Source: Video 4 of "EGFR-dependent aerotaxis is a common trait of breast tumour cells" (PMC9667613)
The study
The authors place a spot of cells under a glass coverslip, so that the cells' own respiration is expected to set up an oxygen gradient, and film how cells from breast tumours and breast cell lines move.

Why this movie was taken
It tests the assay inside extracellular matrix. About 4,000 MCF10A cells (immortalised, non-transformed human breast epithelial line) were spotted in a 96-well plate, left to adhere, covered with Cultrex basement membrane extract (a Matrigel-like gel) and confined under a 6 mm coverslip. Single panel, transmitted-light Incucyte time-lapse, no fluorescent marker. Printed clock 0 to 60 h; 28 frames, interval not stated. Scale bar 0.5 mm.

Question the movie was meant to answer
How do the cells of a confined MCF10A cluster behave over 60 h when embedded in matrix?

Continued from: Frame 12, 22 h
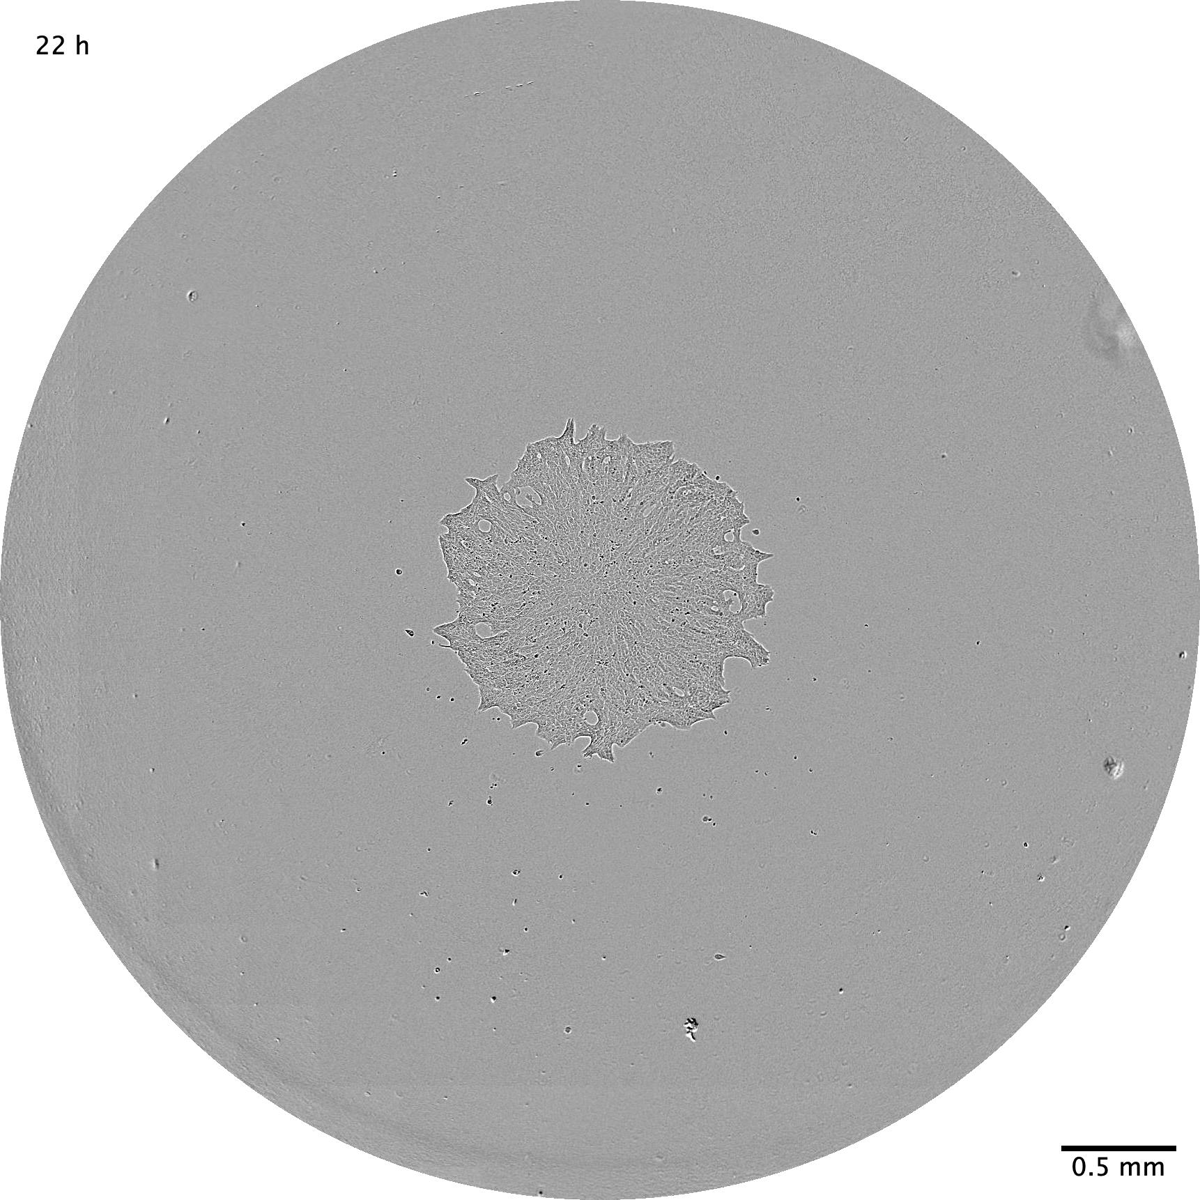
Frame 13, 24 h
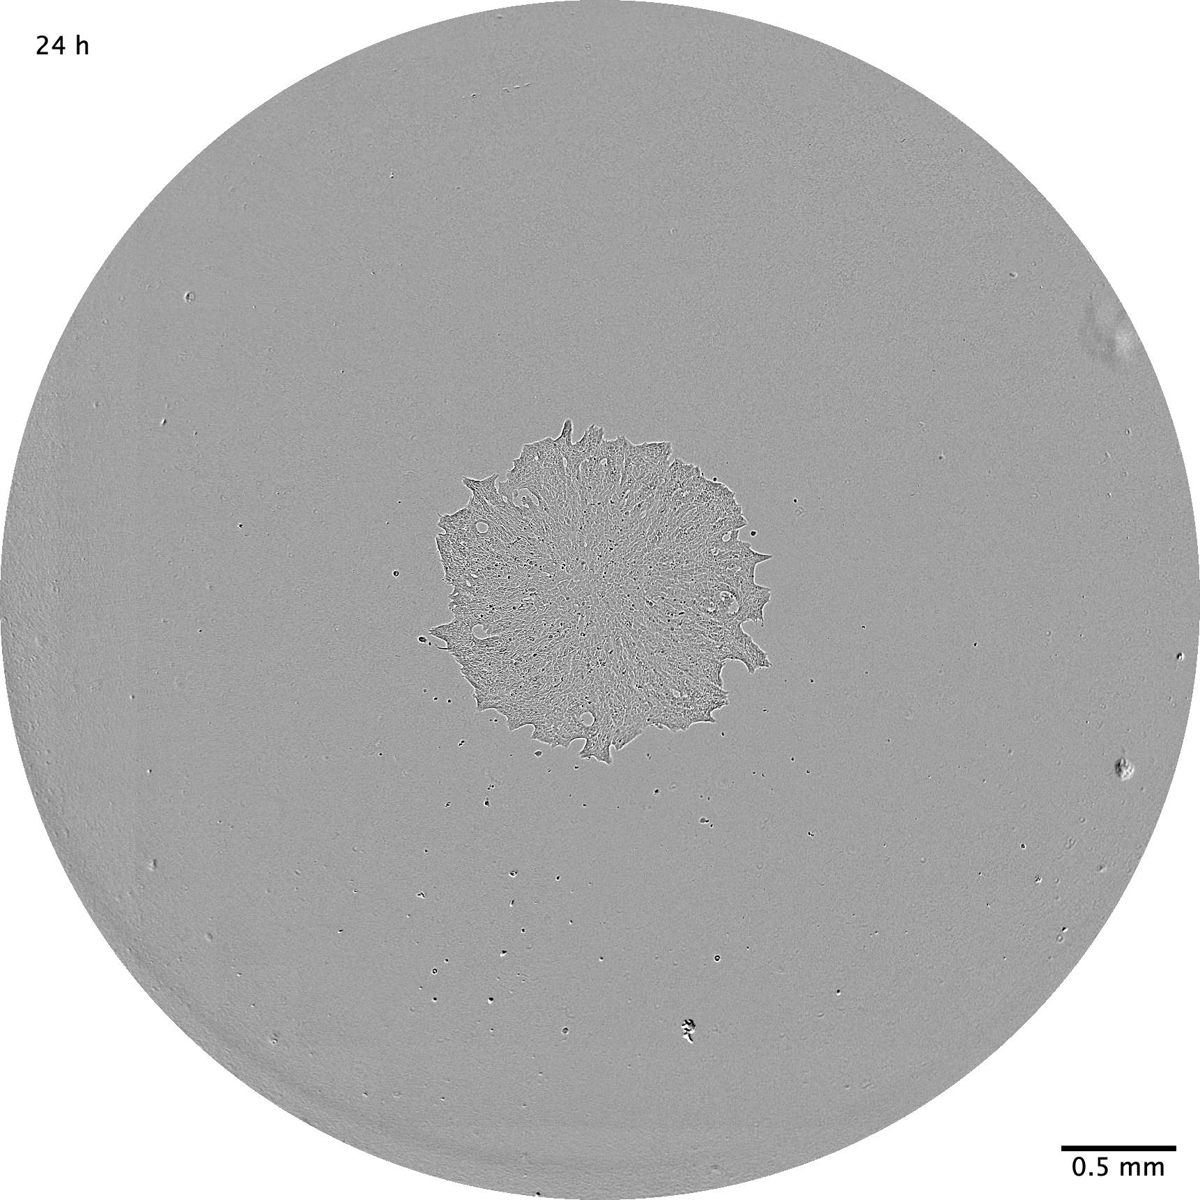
The MCF10A sheet is healing its internal gaps while its rim keeps inching outward. Allowing for a slight shift of the whole field, the colony is about 1.4 mm across and has gained roughly another 5 µm all round, close to the limit of what two hours can show but in line with the earlier pace. The window behind the left tip has changed from nearly round to hook-shaped as its border bulges inward, and the large right-hand window looks more occupied, probably because lamellipodia are entering them. The lowest window stays round, so closure is local and uneven.

The isolated cell beyond the left margin has moved roughly 70 µm toward the sheet and become compact, and it now lies beside the left tip. It had stayed within about 30 µm of one place until 22 h, so it is motile only in bursts. It moved inward, opposite to the expected oxygen rise. Random crawling, contact with a thin process from the tip, or tension transmitted through the matrix could explain this; one cell cannot decide. No cells visibly leave the sheet.

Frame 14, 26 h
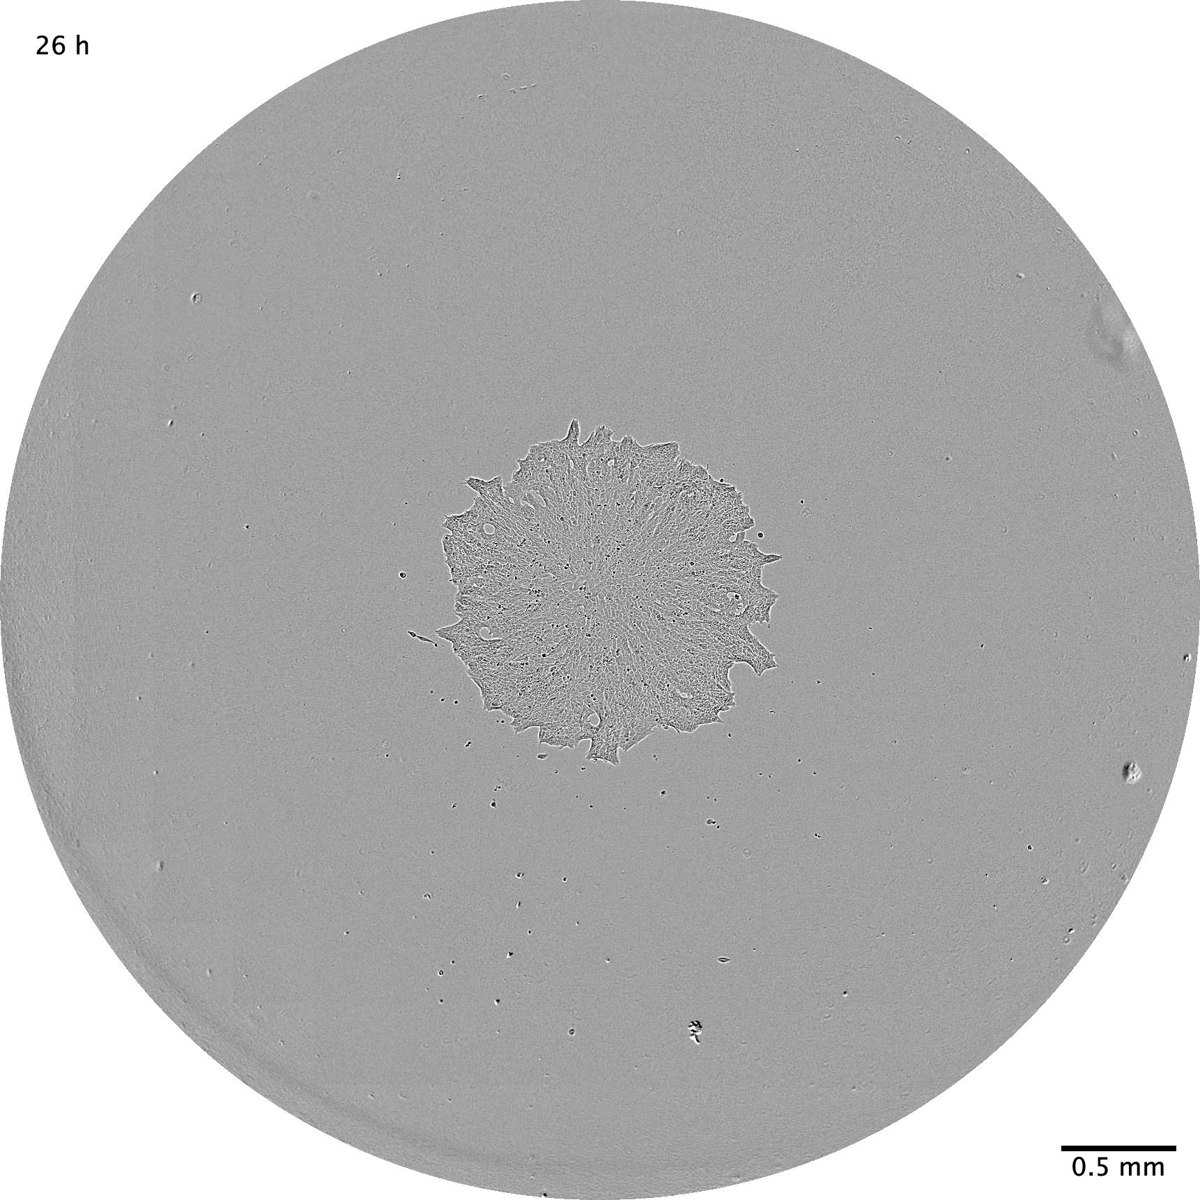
The MCF10A sheet keeps its slow collective creep while the few cells outside it change shape. After discounting the field shift, the colony is about 1.4 mm across and has gained about 27 µm all round since 12 h, with the same radial spokes and pointed tips. The large right-hand window is now mostly occupied and the upper-left one has narrowed, so cells are still spreading into gaps; the hooked and lowest windows persist.

Beside the left tip, the compact body seen at 24 h has become a slender, two-part form roughly 120 µm long, extending away from the sheet. Two daughters aligned end to end are the likelier reading: the two parts together cover about twice the dark area of the earlier cell, even when that cell was itself elongated, and compactness at 24 h would fit mitotic rounding. One stretched cell is still possible, because no division was captured. Either way, the inward movement at 24 h looks transient.

Well below the colony, the small stray body that was round at 24 h is tapered again, as it was up to 22 h. It is probably a living cell that rounded briefly and re-spread in place. Neither change demonstrates oxygen-guided escape.

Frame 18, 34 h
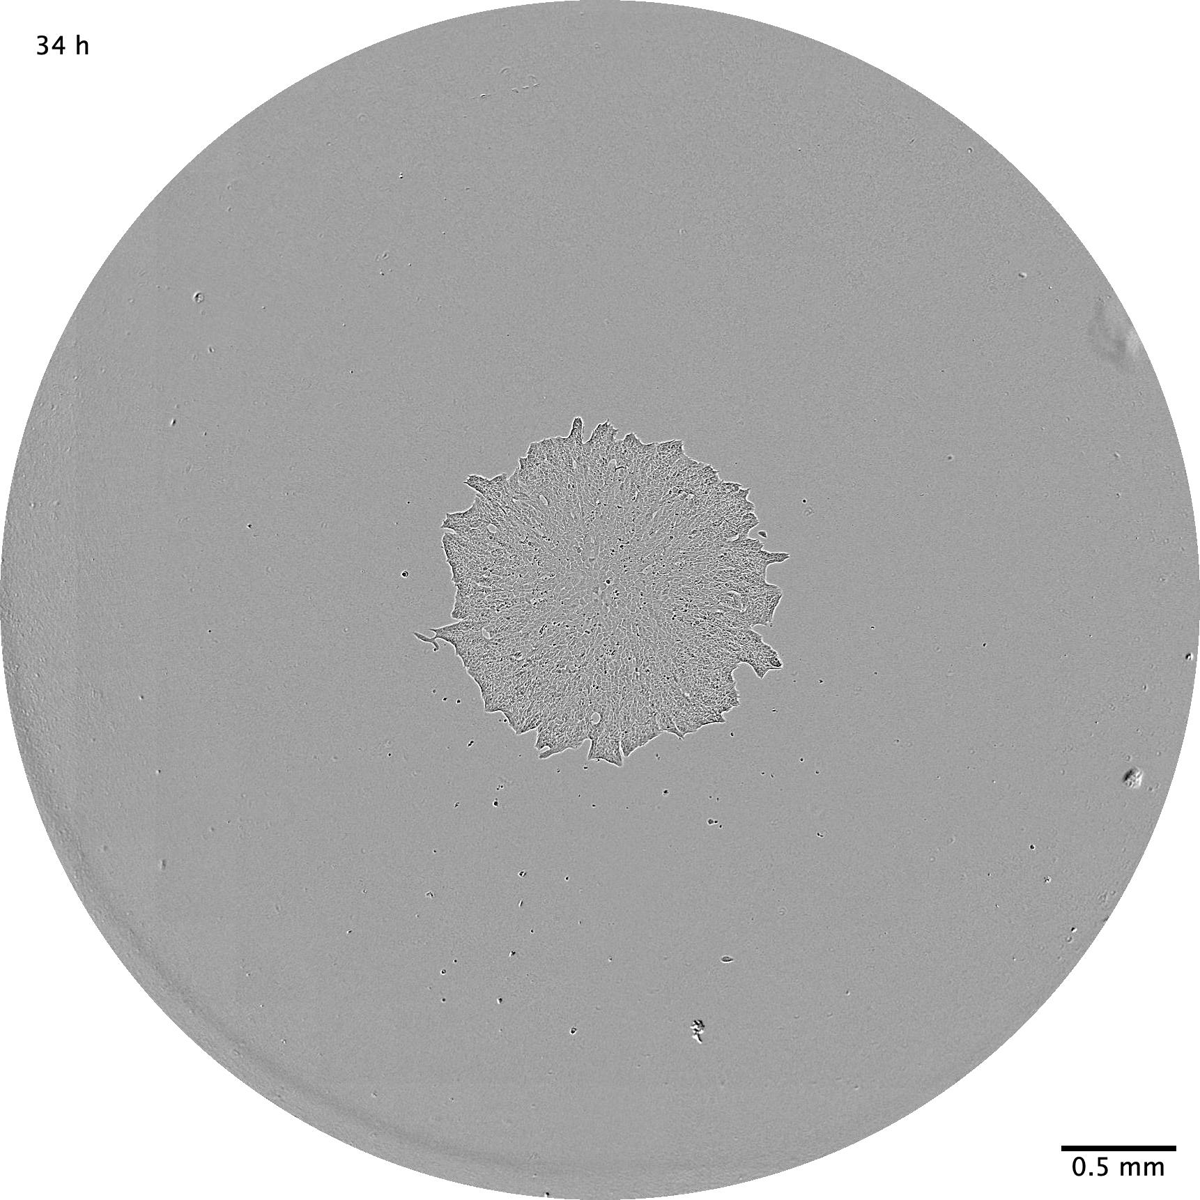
The MCF10A sheet is growing out to its neighbours and absorbing them, while it seals its gaps. Its rim has moved about 14 µm farther all round since 26 h, at the same 1 to 2 µm per hour, and the colony is now close to 1.46 mm across. The slender form beyond the left tip shortened and re-elongated, and by 34 h it lies against the tip, with two thin prongs; the tip had been nearing it. Its outward stretch at 26 h was therefore not the start of an escape. Below the colony, a compact cell near the lower-left rim had stayed almost in place, and the advancing margin reached it at about 30 h; it then elongated and merged by 34 h. Probably, protrusions meet and new cadherin contacts hold the cells, although touching without a junction would look similar.

Inside, the large right-hand window and a smaller lower-right one are almost closed, and the hooked, upper-left and lowest ones have shrunk, consistent with lamellipodial crawling plus contraction around their borders. Radial spokes persist toward the rim but have begun to fade nearer the centre. Contacts with the sheet are winning over any outward oxygen cue, if a gradient exists; gel resistance could also slow the edge.

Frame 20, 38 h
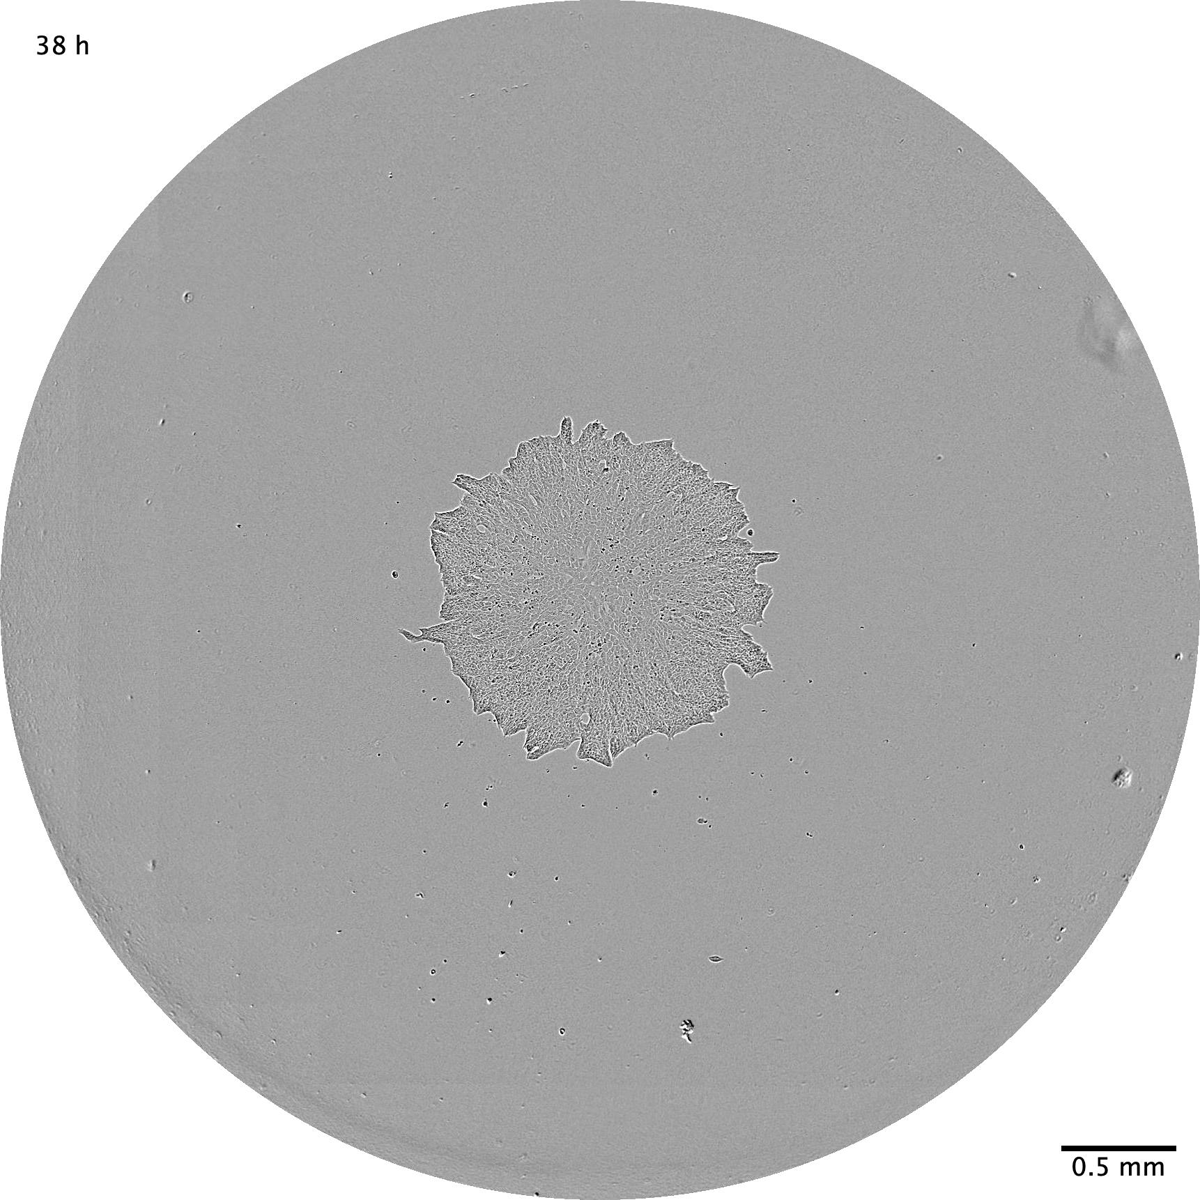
The MCF10A sheet is turning its recaptured outlier into part of its edge, while the whole rim keeps creeping. The two-pronged form at the left tip drew into a single slender point by 36 h, and by 38 h it has a broader, more continuous base joined to the sheet. It therefore looks incorporated, probably through cell–cell adhesion, although junctions cannot be seen. After discounting the field shift, the colony is about 1.47 mm across and has gained another 5 µm or so all round in four hours.

On the right, a marginal projection has become a narrower finger, consistent with protrusion at its end and contraction along its sides. The hooked window is now hard to distinguish, whereas the lowest one stays open.

Radial order is weakening from the inside outward: cells between the centre and the rim lie less strictly along the spokes than at 26 h, while the outermost zone keeps its alignment. Edge tension may be reaching less far inward. Cohesion or gel resistance probably limits the advance to its slow pace, no cells visibly escape, and nothing yet requires oxygen guidance.

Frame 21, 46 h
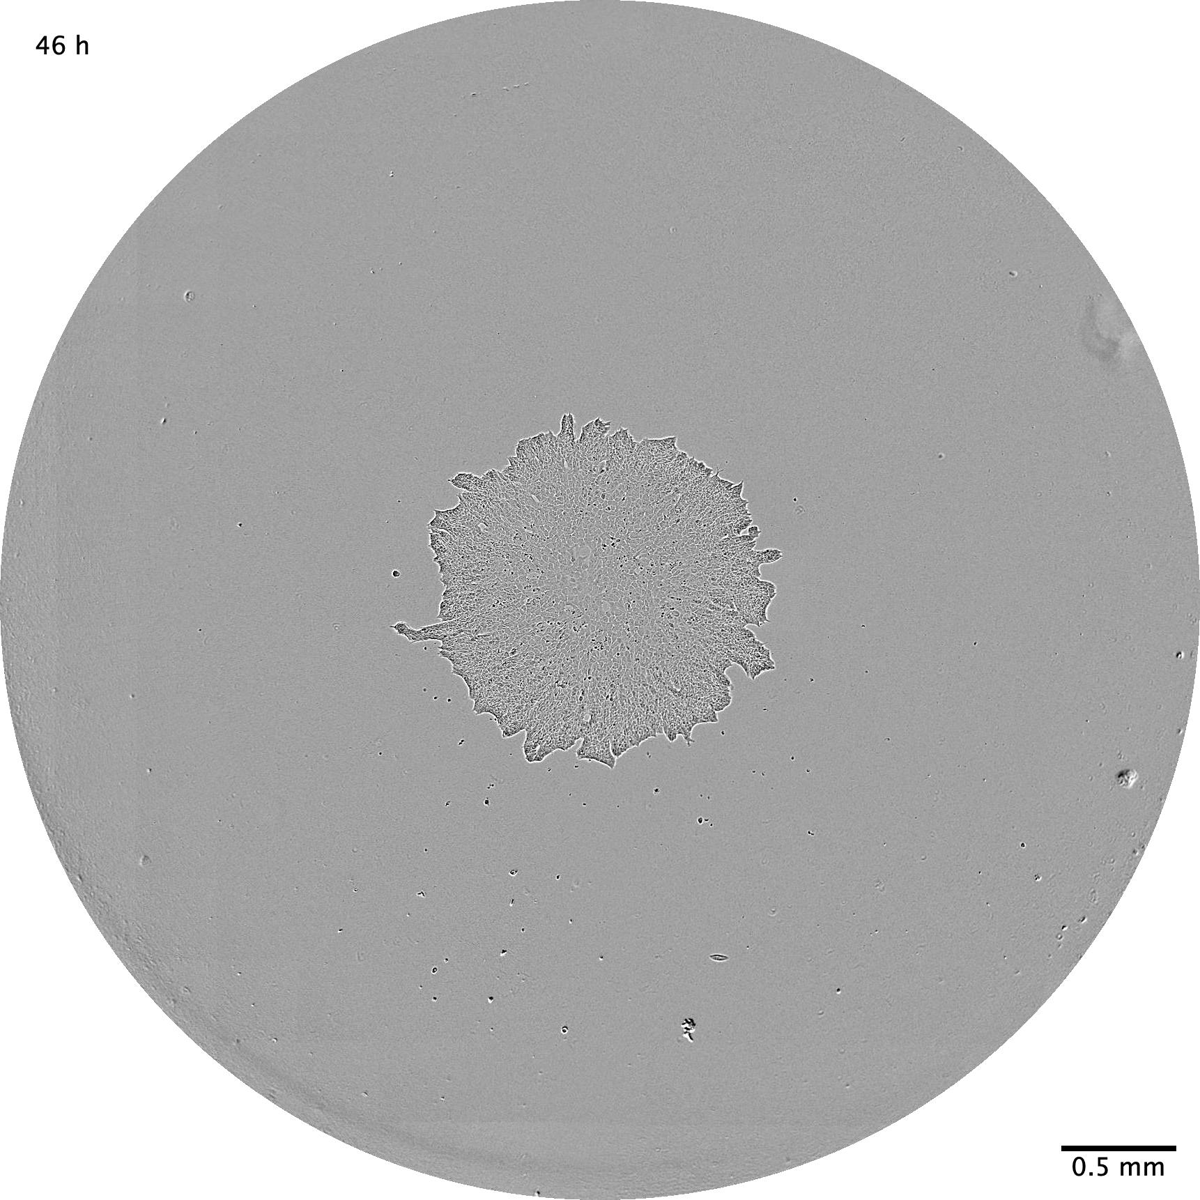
The MCF10A sheet is relaxing into a more settled epithelium in its interior while its rim pushes out blunt fingers. Across the middle, cells that were drawn into radial spokes now show more polygonal, cobblestone outlines, and clear alignment is largely confined to the outer zone. Probably junctions are maturing and less edge tension reaches the centre, or division has packed the cells more closely; no divisions are resolved, and focus may sharpen the outlines. Near the centre, smooth oval patches have also appeared within the sheet, the largest about 70 µm across. They could be fluid-filled domes, which confluent epithelia form elsewhere (PMC10690596), or newly opened gaps; their height is not visible.

At the left tip, the recaptured outlier now ends in a knob with a small spike on a thicker stalk, reaching roughly 40 µm farther out, which supports incorporation. The right-hand finger has also swollen at its end. Just above it, the margin has reached the compact body that stayed still off its edge until 38 h, and appears to be absorbing it.

The whole rim has moved about 12 µm outward in these eight hours, bringing the colony to about 1.5 mm. The lowest window has only shrunk, and no cell visibly leaves. The sheet still spreads as one body, far from the dispersal an oxygen cue might drive.

